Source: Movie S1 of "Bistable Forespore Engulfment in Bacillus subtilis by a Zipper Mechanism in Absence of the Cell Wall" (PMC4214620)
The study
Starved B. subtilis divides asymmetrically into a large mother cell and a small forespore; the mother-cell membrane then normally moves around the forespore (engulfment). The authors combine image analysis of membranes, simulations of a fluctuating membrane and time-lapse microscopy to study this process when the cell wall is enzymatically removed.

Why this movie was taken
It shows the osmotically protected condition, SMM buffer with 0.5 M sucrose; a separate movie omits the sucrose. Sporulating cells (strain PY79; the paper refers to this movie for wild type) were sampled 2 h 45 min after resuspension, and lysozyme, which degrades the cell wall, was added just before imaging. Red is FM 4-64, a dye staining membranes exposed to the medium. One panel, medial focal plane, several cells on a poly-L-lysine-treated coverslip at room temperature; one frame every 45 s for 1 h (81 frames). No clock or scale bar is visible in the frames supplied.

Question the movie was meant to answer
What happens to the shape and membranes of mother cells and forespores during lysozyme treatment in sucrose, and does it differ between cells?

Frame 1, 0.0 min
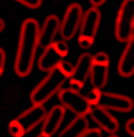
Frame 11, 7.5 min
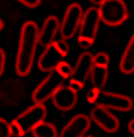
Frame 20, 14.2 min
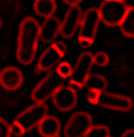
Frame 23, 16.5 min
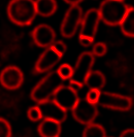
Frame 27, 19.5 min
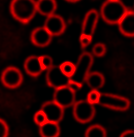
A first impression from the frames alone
An almost closed engulfing membrane slips back, then closes again and holds. Seen: the mother-cell membrane nearly surrounds the forespore at 9.0-9.8 min, is an open cup again by 10.5 min, stays open through 14.2 min, rings again by 16.5 min and then persists to 60 min. The mother cell is a rod throughout. Inference: a leading edge can retract from near closure before it is locked. Adhesion would then behave as a reversible zipper until enough bonds form or the rim closes, and the 5-7 min pause may reflect remaining wall or slow bond recruitment. Established (notes, PMC5158138): SpoIIQ-SpoIIIAH can zip these membranes without wall. A tilt of the forespore out of the focal plane could imitate one open-close cycle.

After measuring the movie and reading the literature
An engulfing bacterial membrane may slip back, then finish
In one wall-stripped sporulating bacterium, the mother-cell membrane wrapped about four-fifths of the young spore in the imaged slice, appeared to slip back within 45 seconds, waited about five minutes and then wrapped it fully, although rotation of an uneven cup cannot be ruled out.

The test that would decide this, a z-stack or fast 3D series separating a retracting edge from a rotating cup, cannot be run on one plane at 45 s. What follows is one clear cell among five sporangia followed in Movie S1.

When the wall is dissolved, the mother-cell membrane either wraps the forespore within a minute or two or retracts. The source paper explains advance by a ratchet whose SpoIIQ-SpoIIIAH bonds prevent backward movement. The first reader saw one cell seeming to do both.

The sighting holds. This cell's bright cup shrinks from 62 to 50% of the forespore outline by 6 min, grows to 82% by 9.8 min, falls to 64% in one frame, stays at 62-68% to 14.2 min, and reaches 100% at 18.0 min, lasting to 60 min. The far-cap brightness agrees: 71, 171, 95, 247. Tracing error is 2-5 points and the rest of the frame is steady. At its first peak the cap was much dimmer than after closure, so it was nearly surrounded, not closed.

Tilt or defocus of a symmetric cup is unlikely: about 60 degrees would be needed, yet septum position and thickness hold. The mother's interior area falls 25% during the first advance and again around and after closure. The paper links shrinkage to engulfment, so the first advance was probably real.

Several measurements count against a true slip. The lower arm moved twice as far as the upper. Haze fills the lumen in frames 12-14 and then clears. A cup in Movie S4 that visibly reorients swings from 57 to 79 to 40% on the same measure. The area rebound at the slip is within about 2 SD. Walled cells are reported with motion read as cup rotation (PMC5158138). Steady septum geometry does not exclude spin about the long axis. I put true slip at 45% and rotation at 38%.

It did not repeat in full in three cells from two other movies; two further sporangia here closed nearly steadily, one only dipped first, one is ambiguous. Fig. 2D already plots the early dip and Fig. 7A reopening without sucrose; Figs 1 and 3 and Figs S1, S9 and S10 show no slip followed by closure. Broder and Pogliano 2006 could not be read. A reversible zipper, wall remnants, tension and re-swelling all remain untested. It is a modest single-cell lead.

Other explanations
1. Rotation of a lopsided cup about the mother-forespore axis, bringing a longer lip into the plane (about 38%). For: lower arm moves about twice as far as the upper; lumen haze in f12-14; Movie S4 cell 3 reorients frame to frame with an arc swing 57->79->40%, partly helped by a touching neighbour; PMC5158138 reads one-side-back, one-side-forward motion as cup rotation. Against: both arms moved in the same sense; septum position and thickness unchanged, though spin about that axis would leave those unchanged too, so this does not exclude it.
2. Rigid tilt or z-shift of a symmetric cup (about 7%). Needs about 60-64 deg of tilt, or a section radius of 44-50% (geometry). Traced radius is 3.7, 3.9, 4.1 px at f12, 13, 15, outer width 14.6, 15.3, 15.1, septum thickness constant.
3. Transient fold, bleb or debris at the forespore pole (about 8%). For: two frames only. Against: brightness continuous with the arms, no separate body.
4. Global focus, gain or compression artefact (about 2%): excluded as a whole-field effect.

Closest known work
Nearest: PMC4214620 (source, opened): same movie; bistable engulf-or-retract, averaged early dip (Fig. 2D), reopening without sucrose (Fig. 7A). Left as new: one sucrose-protected cell with an apparent slip after near-closure and then lasting closure, with mother shrinkage in two steps. 
PMC5158138 (opened at passages): walled, cephalexin-treated sporangia; edge sometimes retracts on one side while advancing slightly on the other, read as cup rotation. Differs: walled, drug-treated, no later closure described. 
PMC12720343 (opened at passages): restates the ratchet preventing backward movement. 
PMC2991294 (opened at passages): phagocytosis model in which a passive zipper has reversible bonds; theoretical precedent. 
Broder and Pogliano 2006 (Cell), the paper's ref. 8 for its earlier movies, was not found by search and NOT read; it may describe such cells.

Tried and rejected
First tracker lost the target at f31; redone with waypoints. Mother segmentation leaked at threshold 60; lower thresholds used. Other S1 sporangia: F1 50->100%, backward steps <=5 points. Top-right 40-50->100% by f32 without a step back in f26-35; its f36-44 values are tracking loss. Bottom-left 50->70% at f9->10 is a neighbour touching the cap; it falls to about 38-40% and closes by f26, then reads 75-100% because its ring sits near the threshold. Middle 55->68->50->about 66-81%, a possible one-sided bounce, but it abuts a neighbour, so ambiguous. Left sporangium: lumen centre jumped, not used. Arc values are slice measures, not 3D coverage. Movie S3 (simulation) not opened. Fission cannot be tested.

